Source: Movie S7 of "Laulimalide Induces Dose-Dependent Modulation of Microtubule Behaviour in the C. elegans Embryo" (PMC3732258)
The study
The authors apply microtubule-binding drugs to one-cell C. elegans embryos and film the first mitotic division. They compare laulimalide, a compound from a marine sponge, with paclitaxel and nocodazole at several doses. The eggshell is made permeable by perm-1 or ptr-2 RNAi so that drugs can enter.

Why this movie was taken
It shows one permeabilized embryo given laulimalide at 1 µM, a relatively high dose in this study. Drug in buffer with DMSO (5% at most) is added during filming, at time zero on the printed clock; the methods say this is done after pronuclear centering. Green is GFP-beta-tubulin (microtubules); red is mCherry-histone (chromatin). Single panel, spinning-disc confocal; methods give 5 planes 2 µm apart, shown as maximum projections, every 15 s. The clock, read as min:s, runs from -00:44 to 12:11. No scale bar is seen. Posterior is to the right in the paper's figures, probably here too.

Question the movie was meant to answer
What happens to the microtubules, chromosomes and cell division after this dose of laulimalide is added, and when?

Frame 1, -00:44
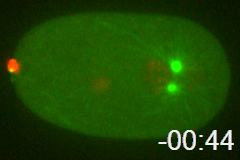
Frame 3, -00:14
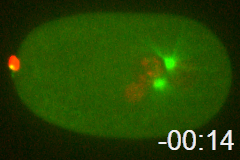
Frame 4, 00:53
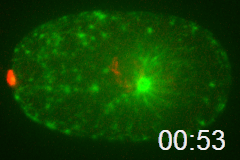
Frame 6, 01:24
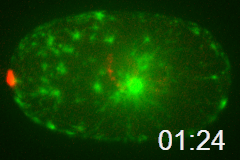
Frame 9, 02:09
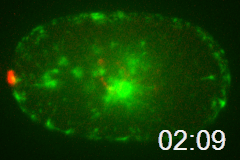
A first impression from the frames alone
Cytoplasmic microtubule assemblies form mainly in the anterior half. Seen: at 00:53-01:24 about two dozen to 16 foci crowd the anterior cytoplasm, while the posterior interior has only one or a few; the cortex has foci all round. The centrosomes sit on the posterior side at this time. Inference: the centrosomes may locally deplete tubulin or nucleators, astral transport may sweep foci in, or PAR polarity may bias nucleation or microtubule stability. The background does not predict a polarized response to a drug in solution.

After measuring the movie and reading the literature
Drug-induced microtubule clusters crowd one embryo's front half
For about a minute of filming after a high dose of laulimalide, bright microtubule clusters fill the front half of this one worm embryo but hardly the inside of its rear half; the cause is unsettled, and one embryo given another drug shows the opposite pattern.

First, what speaks against a general claim: the anterior bias is seen in one of one embryo given 1 uM laulimalide, and in neither of the two opened embryos given paclitaxel. Movie S2 shows the reverse. The minute in which the foci form was not filmed, so failure to form cannot be separated from early clearance.

Within this embryo the observation holds. At 00:53 the interior of the anterior half holds 18 bright microtubule foci and the posterior interior one; the next four frames give 23/3, 19/1, 15/3 and 13/2. Injected spots of realistic brightness are found equally well or better in the posterior, and three movies without stabilisation give no foci in 11 of 11 frames. Fainter foci are less lopsided (44/9, then 36/18). The cortex has bright foci all round, 18/7 at first and even by 01:24. The bias is brief: anterior foci become fewer and larger, and some end up beside the central aster.

Why anterior? The drug was added before the pronuclei had centred. By 00:53 astral microtubules spread through much of the posterior interior, and the anterior is the only large region without them. Printed embryos with roughly central asters have foci at both ends. Aster position is therefore the leading account, but only at about 40%. Distance from the aster is not enough: at equal distance the counts are 13/1, 14/2 and 12/1 in frames 4-6 (p=0.006-0.018), falling to 10/3 and 7/2; a narrower band was weaker. In S2, foci were richer on the posterior side at equal distance, 3/19. That asters gather or starve foci is inference.

Uneven drug entry is the main rival (about 25%). In S2 foci advance from posterior to anterior within two minutes, and an independent paper calls equilibration of permeabilised embryos uncertain. Here, though, no front is seen and the posterior interior never fills. Tilt of a five-plane stack (about 15%) and PAR polarity (about 10%) stay open. S6 has no anterior excess but starts at 03:13.

The source paper says foci form 'throughout the cytoplasm', prints an anterior cluster in Figure 3 without comment and plots only outcome percentages in Figure 4. My searches found no report of an axial bias. What is new is a count in one embryo. Several embryos dosed before and after centring, with full-depth stacks and a recorded side of entry, would decide.

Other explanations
1) Uneven drug arrival (about 25%). For: in S2 foci advance from posterior to anterior over about 2 min, so the response can be uneven along the axis and differ between embryos; a 5 ul drop was added to a 5 ul drop, no mixing described; cortical bright foci here are also anterior-rich at 00:53 and even by 01:24. Against: no advancing front is seen here; the posterior interior never fills; the posterior aster already looks altered at 00:53. Entry side was not recorded. 
2) Tilt or depth sampling (about 15%). For: five planes 2 um apart do not span the embryo; the field may have shifted at drug addition; small foci at upper left blend with the cortex. Against: sharp cortical ring at both ends; large anterior foci come together in the interior. Full-depth data do not exist here. 
3) PAR-dependent bias in nucleation or stability (about 10%). For: direction fits, and the bias survives distance matching. Against: S2 is reversed and S6 lacks it, though both are paclitaxel. Needs par mutants; untested. 
4) Detection or display artefact (under 5%): injected spots are recovered at least as well in the posterior, and controls give zero. Remaining probability: causes not listed.

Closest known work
Nearest: PMC3732258 (opened, the source), same foci and probably the same embryo in Fig 3; what is left as new is only the axial count in one embryo and its fading. PMC3173474 (opened, passages): perm-1 drug method, medium equilibrates in about 5 s in its microdevice; no axial pattern in passages read. PMC3784451 (opened, passages): says it is unclear whether permeabilised embryos equilibrate with the medium or a more complex diffusion occurs, which bears on uneven entry. PMC5838244 (opened by word search for taxol, paclitaxel, nocodazole, permeabil: no match). PMC3080402 and PMC10881172 (search openings only): long astral microtubules and polarity; dynein organising asters in frog egg extract. Polarity-dependent cortical microtubule stability is recalled from memory, not opened, so only a lead.

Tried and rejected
Poorer detection in the posterior: rejected. Detector producing foci without stabilising drug: rejected, 0 in 11 control frames. Simple distance from the aster: tested and not sufficient in frames 4-6. Cortical foci taken for cytoplasmic: reduced by the 0.82 radius limit, not excluded for small upper-left foci. Fixed anterior bias under stabilising drugs: not supported, 0 of 2. Automatic hull mask failed because of the clock and was replaced by hand-set outlines; aster centres in S2 and S6 were set by hand. The first run of the added tests returned nothing and was repeated. Foci were not linked into tracks; merging is read from spot lists and images.

